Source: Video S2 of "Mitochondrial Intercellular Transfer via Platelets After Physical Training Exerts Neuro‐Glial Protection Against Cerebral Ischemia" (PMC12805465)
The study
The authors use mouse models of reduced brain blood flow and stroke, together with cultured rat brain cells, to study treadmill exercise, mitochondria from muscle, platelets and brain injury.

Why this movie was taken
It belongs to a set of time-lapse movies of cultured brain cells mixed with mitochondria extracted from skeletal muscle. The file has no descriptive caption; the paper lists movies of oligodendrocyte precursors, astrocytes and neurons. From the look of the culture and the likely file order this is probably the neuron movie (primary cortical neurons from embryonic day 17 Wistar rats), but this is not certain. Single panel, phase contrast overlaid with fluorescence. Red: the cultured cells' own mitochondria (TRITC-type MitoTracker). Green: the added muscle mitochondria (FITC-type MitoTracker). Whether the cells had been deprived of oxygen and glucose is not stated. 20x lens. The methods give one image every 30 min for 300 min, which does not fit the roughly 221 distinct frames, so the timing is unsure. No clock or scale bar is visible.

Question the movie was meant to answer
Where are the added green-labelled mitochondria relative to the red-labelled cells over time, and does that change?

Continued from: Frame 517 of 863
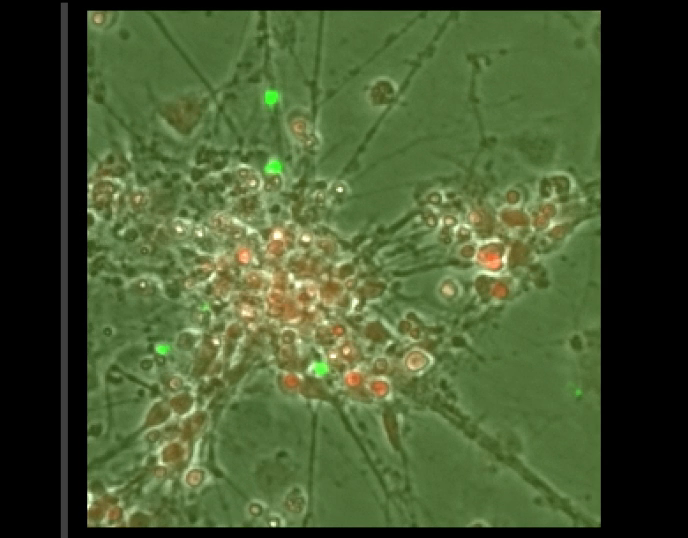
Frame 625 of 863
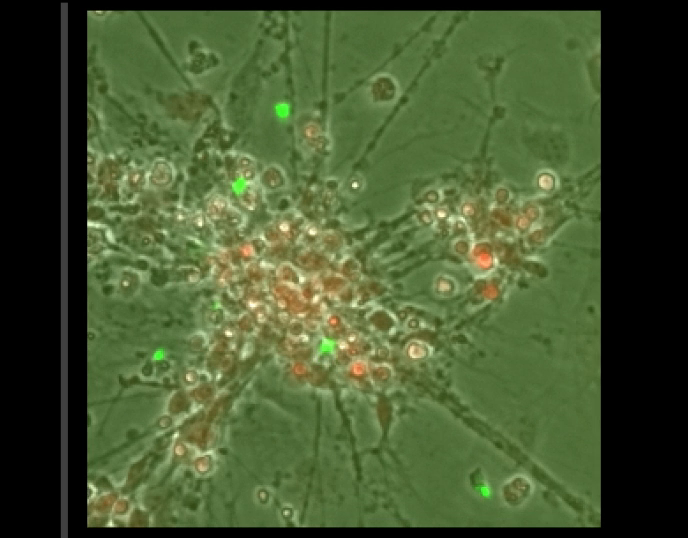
Neurons are failing one by one. At the main clump's lower edge, one strongly labelled soma dims while its neighbour stays well labelled, which favours local depolarisation, dye loss or death over bleaching. In the second clump, a cell becomes a bright sphere and stays round, and nearby beaded neurites suggest continuing axonal injury.

Two donor aggregates move further into the clump. The bundle-root one shifts inward about a soma width, more than its neighbours, so "local trapping" was too strong. The upper one slides past a round body, quickly and then slowly, into bright flank debris, where cell traction or settling could hold it. Both remain compact, so uptake is still unshown.

A donor body enters over open ground at the edge of a dark, unlabelled body. The two advance together and reorient, with a granular round body alongside. A phagocyte may be carrying it, but drifting debris stuck to donor material could look similar.

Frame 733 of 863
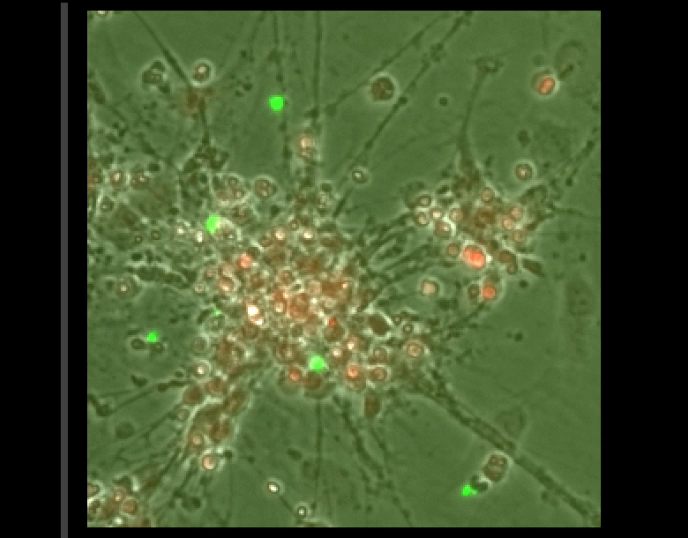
Rounded neurons appear to be passing from early damage to membrane failure. The bright sphere at the outer end of the main clump loses its rim early, and the one by the second clump dulls and shrinks later. Loss of phase brightness often marks membrane leakage, though tilt or focus could contribute. A large, haloed flank cell disappears midway, and the tapered cell below the main clump shortens its process late.

The beaded neurite above the second clump fails early: within one exposure (by frame 637) its shaft disappears, leaving the outer tip isolated and a dark bead near the base. From about frame 697 a smooth process, broad at its base, again spans the gap to that tip and thickens. New outgrowth from a surviving neuron, or a glial cell extending along the old track, could explain this; recovery of the lost neurite is not shown.

Donor aggregates still follow their surroundings. The flank aggregate sinks into bright debris, mostly before frame 700, and overlaps a pale body, a small one moves with dark fragments, and the outermost shifts with its neurite. The bundle-root aggregate slides back toward the clump's edge, so its earlier inward move was not progressive entry. All stay compact; uptake remains unshown.

Over open ground, the dark body swings around its donor particle as the granular body joins them, which fits sticky debris or a phagocyte. A host-labelled round cell also enters beyond the second clump, drifting or migrating.

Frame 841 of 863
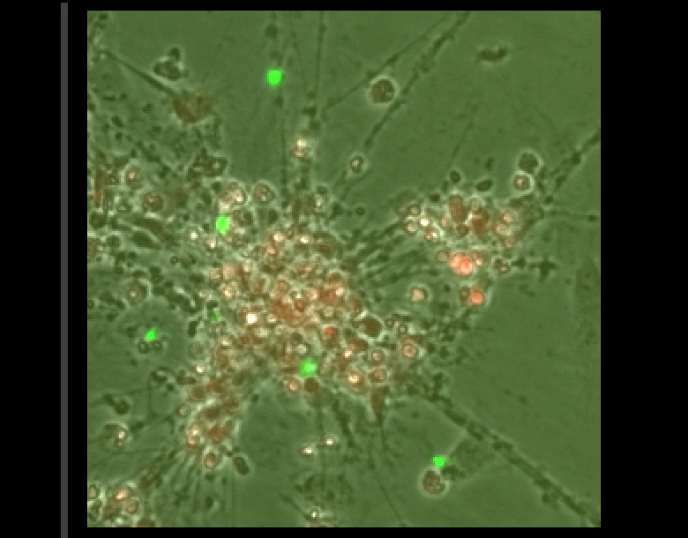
The smooth process that had come to span the gap above the second clump now fails. It stays intact and thickens at first, then within one exposure (frame 769) breaks into dark beads at its base, and it soon disappears, leaving the outer tip isolated again. Cytoskeletal breakdown probably severed it, although whether it belonged to a neuron or a glial cell is unknown. Nearby, the most strongly host-labelled cell rounds up and then becomes lobed, suggesting apoptotic blebbing, although overlapping cells could look similar. Damage is not uniform: the tapered cell below the main clump draws out a long process again, so its earlier shortening was reversible.

In the main clump, a strongly labelled soma near the damaged flank loses its host signal abruptly and others at the lower edge fade later. Two cells of the second clump stay bright, which favours local depolarisation or dye loss over bleaching alone.

The outermost donor aggregate moves outward by about one to two soma widths, while those at the flank and bundle root shift only slightly. The bundle-root aggregate softens and its peak label falls by about a fifth while the outermost keeps its brightness; defocus or an overlying cell could cause this, and no label spreads around it. Over open ground, the granular body swings around the donor particle as both advance toward the clump, consistent with a phagocyte or sticky debris. Uptake remains unshown.

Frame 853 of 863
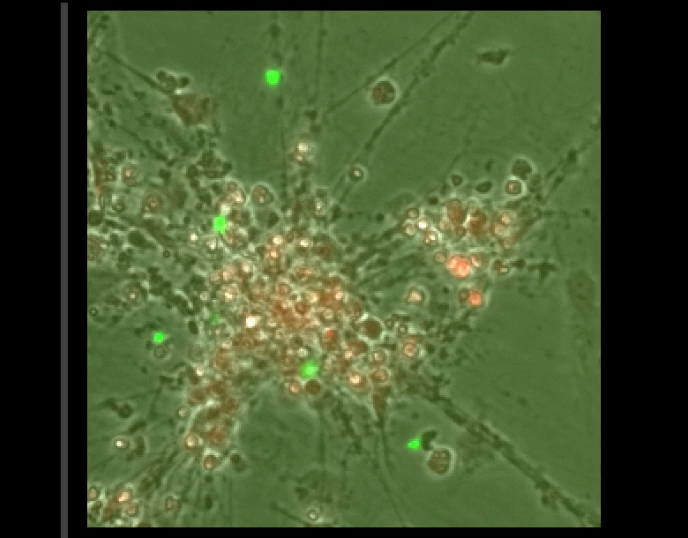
The trio over open ground behaves more like a motile cell with cargo than passive debris, though this is not settled. In one step the donor particle moves about one to two soma widths inward. The dark body stays against it and becomes compact and curved, while the broad, faint sheet beside it largely disappears. The granular body loses contact with the donor particle and trails behind the dark body. A phagocyte retracting a flat lamella could do this, but a rolling, sticky cluster is still possible. The donor label stays outside the dark body's outline.

Two bright bodies below the main clump vanish together, probably loose debris carried off. A smaller donor body beyond the flank drifts inward, with one of its two round neighbours no longer visible, so that grouping was loose. Two rounded cells at the second clump's outer end also move inward, consistent with residual traction.

The bundle-root and flank aggregates barely move and stay compact, and host label is largely unchanged; uptake is still unshown.

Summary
This looks like a cortical neuron network whose clumped somata share neurite bundles under tension. Their mitochondria must power transport and ion balance along those neurites. The file holds 72 exposures, each shown for 12 frames. A flat, probably glial cell rounds, cleaves and respreads between frames 85 and 133, most probably by mitosis. That usually takes about an hour in cultured cells (median 52 min in HeLa, PMC3180452), so exposures may be about 30 min apart and the movie about 36 h long; this is an inference, so I give frame numbers. At frames 1–47, most neurons keep their shape and damage is concentrated in one flank, but host label is already falling. It drops fastest early, to about three quarters of its start in the main clump by frame 85, a little under 60% by frame 193 and 40% at the end. By frame 193 somata are also rounding. Around frames 217–337, neurites and flank cells pull inward, probably because tension overcomes weakening attachments. From about frame 409 onward, loss spreads cell by cell: somata round, brighten, then dull, and processes break. By frame 853, much of the network consists of small round bodies with beaded processes, although a few cells stay strongly labelled. Donor mitochondria remain mostly compact aggregates that drift, lodge among neurites or debris, and sometimes leave. Without controls, neither the cause of death nor any donor effect can be judged.

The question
The movie answers this partly. Donor label starts as three separate bodies outside the somata (frame 1), and its positions change repeatedly (frames 47, 211). By frame 409, more lies near the main clump: at the neurite-bundle root, in the damaged flank and beside the upper cells. At frame 853, one body overlaps the lower edge, others sit in or near the flank, and two remain outside. Proximity therefore increases somewhat, but not steadily, and individual aggregates cannot always be followed. No visible donor label spreads into host somata or neurites. Uptake is not shown, but it is not excluded: neurons internalise isolated mitochondria in other work (PMC10350566), single mitochondria may be too small or dim to see here, and a widefield overlay cannot separate inside from above. Overlap alone would not settle it either, because MitoTracker dyes can reach neurons without mitochondria (PMC13030966).

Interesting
First, a dark body and a granular round body accompany a donor particle over open ground (frames 541–853). A phagocyte may be carrying it; my confidence is low to moderate, since sticky debris could look similar. Live microglial markers, confocal stacks and blocked phagocytosis would test this.

Second, host label fades unevenly. Both clumps lose label on average from the first step, the main clump faster, yet two cells of the second clump stay as bright as they began or brighter. This suggests depolarisation, dye leakage or death in most cells rather than uniform bleaching alone, with moderate confidence. A ratiometric potential dye combined with a membrane-leak dye would establish the order of events.

Third, the beaded neurite above the second clump disappears in one exposure (frame 637), a smooth process spans the same gap by about frame 697, and that too breaks at its base (frame 769). Both losses follow the network's contraction, so tension might help to sever weakened processes. I am fairly sure of the sequence but unsure of its cause, or whether the second process is neuronal or glial. Neuronal and glial live markers, and inhibition of myosin II, calpain or SARM1 in separate cultures, could distinguish regrowth, mechanical breakage and programmed axon degeneration.

